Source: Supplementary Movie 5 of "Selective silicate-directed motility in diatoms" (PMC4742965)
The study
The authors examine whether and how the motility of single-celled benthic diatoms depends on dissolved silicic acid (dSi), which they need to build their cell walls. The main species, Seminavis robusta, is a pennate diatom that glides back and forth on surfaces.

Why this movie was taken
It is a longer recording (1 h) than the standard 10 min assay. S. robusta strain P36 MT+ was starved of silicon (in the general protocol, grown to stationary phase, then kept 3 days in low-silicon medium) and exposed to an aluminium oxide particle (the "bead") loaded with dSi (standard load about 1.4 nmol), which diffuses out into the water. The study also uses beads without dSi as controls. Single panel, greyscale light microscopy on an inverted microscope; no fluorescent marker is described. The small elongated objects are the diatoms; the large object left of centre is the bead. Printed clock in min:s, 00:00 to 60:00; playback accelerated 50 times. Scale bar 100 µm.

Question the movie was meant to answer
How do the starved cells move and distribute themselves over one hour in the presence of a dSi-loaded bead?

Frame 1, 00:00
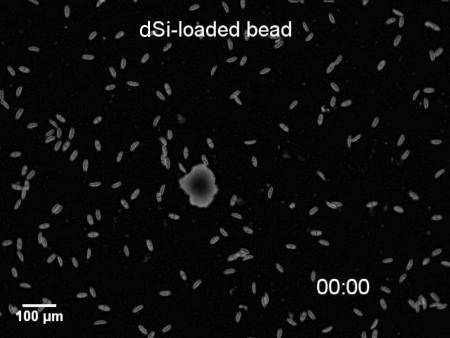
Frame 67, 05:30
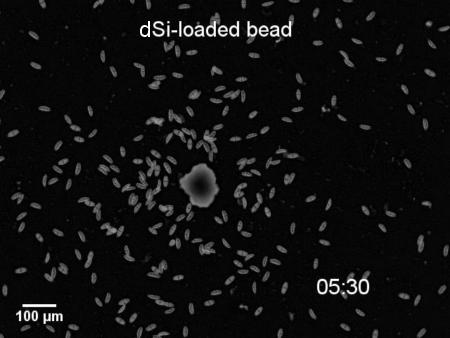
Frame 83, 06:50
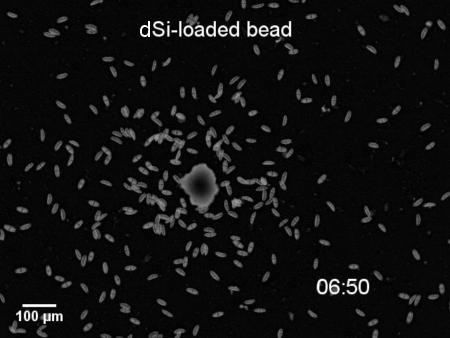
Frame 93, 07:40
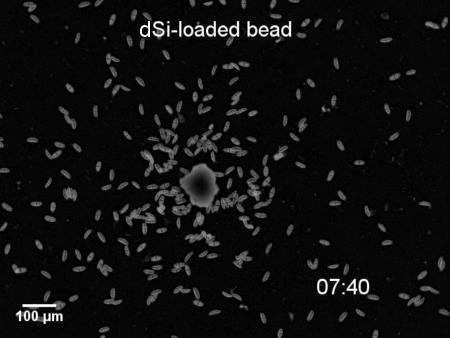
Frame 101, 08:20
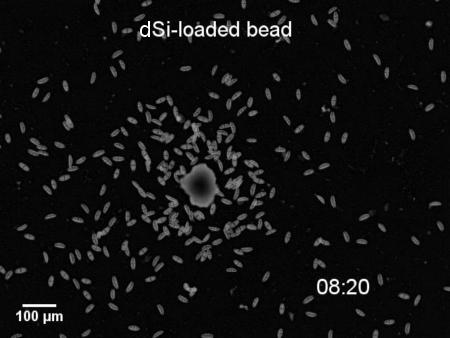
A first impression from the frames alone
Cells first gather in a ring and leave the silicon source almost bare; the clear zone then closes over about five minutes. Frames show: the couple of cells at the bead edge at 00:00 are gone by 01:40. At 03:20 many cells have gathered, but almost none lie within several tens of µm of the edge. The gap is narrower at 05:00, cells touch the edge by 05:30 to 06:50, and the bead is ragged with cells after 14:40. Established: a small solute sets up a gradient at this scale within seconds to tens of seconds, so gradient formation alone does not explain a gap that closes over minutes. Inference: cells may avoid or fail to read very high dSi (or a pH or aluminium microenvironment) until release weakens, so an optimum concentration moves inward. Alternatively, the sensing bias may act at a distance while random reversals fill the centre late. Small numbers at 01:40 make chance possible early on.

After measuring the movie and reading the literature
Diatoms gather around a silicon bead, touching late
Around one silicon-loaded bead, silicon-starved diatoms first crowd into a loose ring about 0.1 mm out, leave the ground next to the bead almost empty for about four minutes, then close in; beads without silicon also had sparse ground early, so silicon is not shown to be the cause.

The control comes first because it limits the claim. Both beads without silicon also had thinly occupied ground beside them early on (inner/outer ratio 0.15 and 0.12 at 30-120 s), rarer than simulated wandering predicts (0-5% of runs). Their cells are few, slow and partly immobile, and neither has a ring. No movie varies the silicon load, and loaded beads were dried with sodium silicate while controls got water. So silicon is not shown to cause the gap.

What is seen, at one bead, is clear. Within half a minute the few cells beside it leave. Over the next three and a half minutes cells gather at a distance: at 2-3 min they cover about 23% of the ground 85-105 µm out and essentially none within 25 µm. A cell lies within 6-25 µm in 2 of 21 samples at 30-240 s, against 24 of 24 after 6 min. The crowd's inner edge stays 65-75 µm out until 4 min and reaches about 15 µm by 7-8 min.

Ordinary attraction would not look like this. Simulated gliders started from the real first frame never reached the measured ratios of 0.11 and 0.06 (0 of 750 runs), whether unbiased, attracted, or speeding up near the bead. Attraction that stops near the bead also fails; only a reversed bias there brackets the value. I therefore infer, at about 65%, that cells here were briefly turned back near the bead. Turning itself was not tracked, and the model rates are assumed.

Repeats are poor. Movie 3, another strain with a loaded bead, shows a weak dip and fill (ratio 0.70-0.77). Its early outward drift is not significant (6 out, 1 in, of 14 tracks), while the inward phase at 2-3 min is. Navicula shows no gap. In the paper's own Fig 2a another loaded bead has cells beside it at 3 min, and bin A counts in Figs 2b and 4 do not dip.

The most economical reading is that a short-lived disturbance or surface effect, possibly shared by all such beads, becomes conspicuous when silicon draws a crowd to its border. Alkali from the silicate, or silicic acid above a preferred level, remain open; the paper's estimate of about 100 µM at the bead argues against the last.

The paper does not report the stage; its innermost bin mixes the bead with about 50 µm of ground. Follow-ups opened in part do not mention it, and bacterial theory has a related hold-back effect. Decisive: 20 µm radial counts, several loads, alkali-matched and pre-leached beads, one frame per second.

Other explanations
1) General bead effect, not dSi (~45%). For: in/out at 30-120 s is 0.15 (Movie 4) and 0.12 (Movie 2); unbiased gliders from the real start positions reach that in 0-5% of runs at all 8 settings; Movie 4 at 120-240 s (0.18) 5%; random-place P 0.009-0.04 before 240 s. Against: few, slow, partly immobile cells not in the model; Movie 2 at 120-240 s (0.67) is ordinary (30-55% of runs); its void was there at time zero; cells touch the Movie 4 bead at 20 and 100 s; Movie 3 and Navicula beads are not similarly bare. 2) Alkaline burst (~20%): loaded beads dried with sodium silicate, controls with water. Against: buffered sea water; control voids have no such source. 3) dSi above an optimum (~18%). For: fades with time; Movie 3 dips. Against: control voids; estimated ~100 µM at the bead at ~460 s, no more than culture medium (106-246 µM); Navicula shows none. 4) Faster gliding near the source (chemokinesis): a 4x speed-up with bias lowers the ratio to 0.30-0.40 at best in the median (lowest run 0.16), not 0.06-0.11; published bin A speed in dSi rises during 600 s rather than starting high, so at most a contributor. 5) Temporal sensing of rising concentration: not tested. 6) Attraction at a distance with late random filling: lowest run 0.55, rejected under the assumed rates. 7) Geometry and contact: unbiased 0.64-0.92 median. 8) Chance local patch: random-place P ~0.025 for this movie.

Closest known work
Nearest: PMC4742965 (source, opened), same assay, reports net attraction, faster gliding near the bead and germanium avoidance; what is left as new is only the early ring-and-gap at one bead and its closure. PMC6331598 (passages opened): same beads and diatom, counts within 115 µm of the edge over 10 min; no early gap in the passages found. PMC6460271 (opened by keyword): phosphate attraction; no passage on avoidance or a halo found. PMC7960630 (passages opened): theory for bacteria in which faster swimming at high concentration holds part of a population at lower attractant; similar in kind, no emptied zone at a bead. PMC5578741 (abstract only): two-way thermotaxis of E. coli with accumulation at an intermediate level. PMC2857857 (abstract only): clearing zones around test plugs can be false positives.

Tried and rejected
Steady attraction, attraction stopping near the bead, and near-bead speed-up up to 4x as sole causes (a first version of the last test, a check, gave no output). Frame-pair velocities in Movie 3 suggested an outward drift, but counting per track leaves it non-significant: 14 tracks within 70 µm at 0-120 s, 6 out and 1 in by >10 µm, mean +0.38 µm/s, interval -0.15 to 1.09; only the inward phase at 120-180 s is clear (9 tracks, 0 out, 5 in). At 240-300 s Movie 3 tracks again move out as often as in (12 out, 5 in of 36). Load dependence could not be tested.

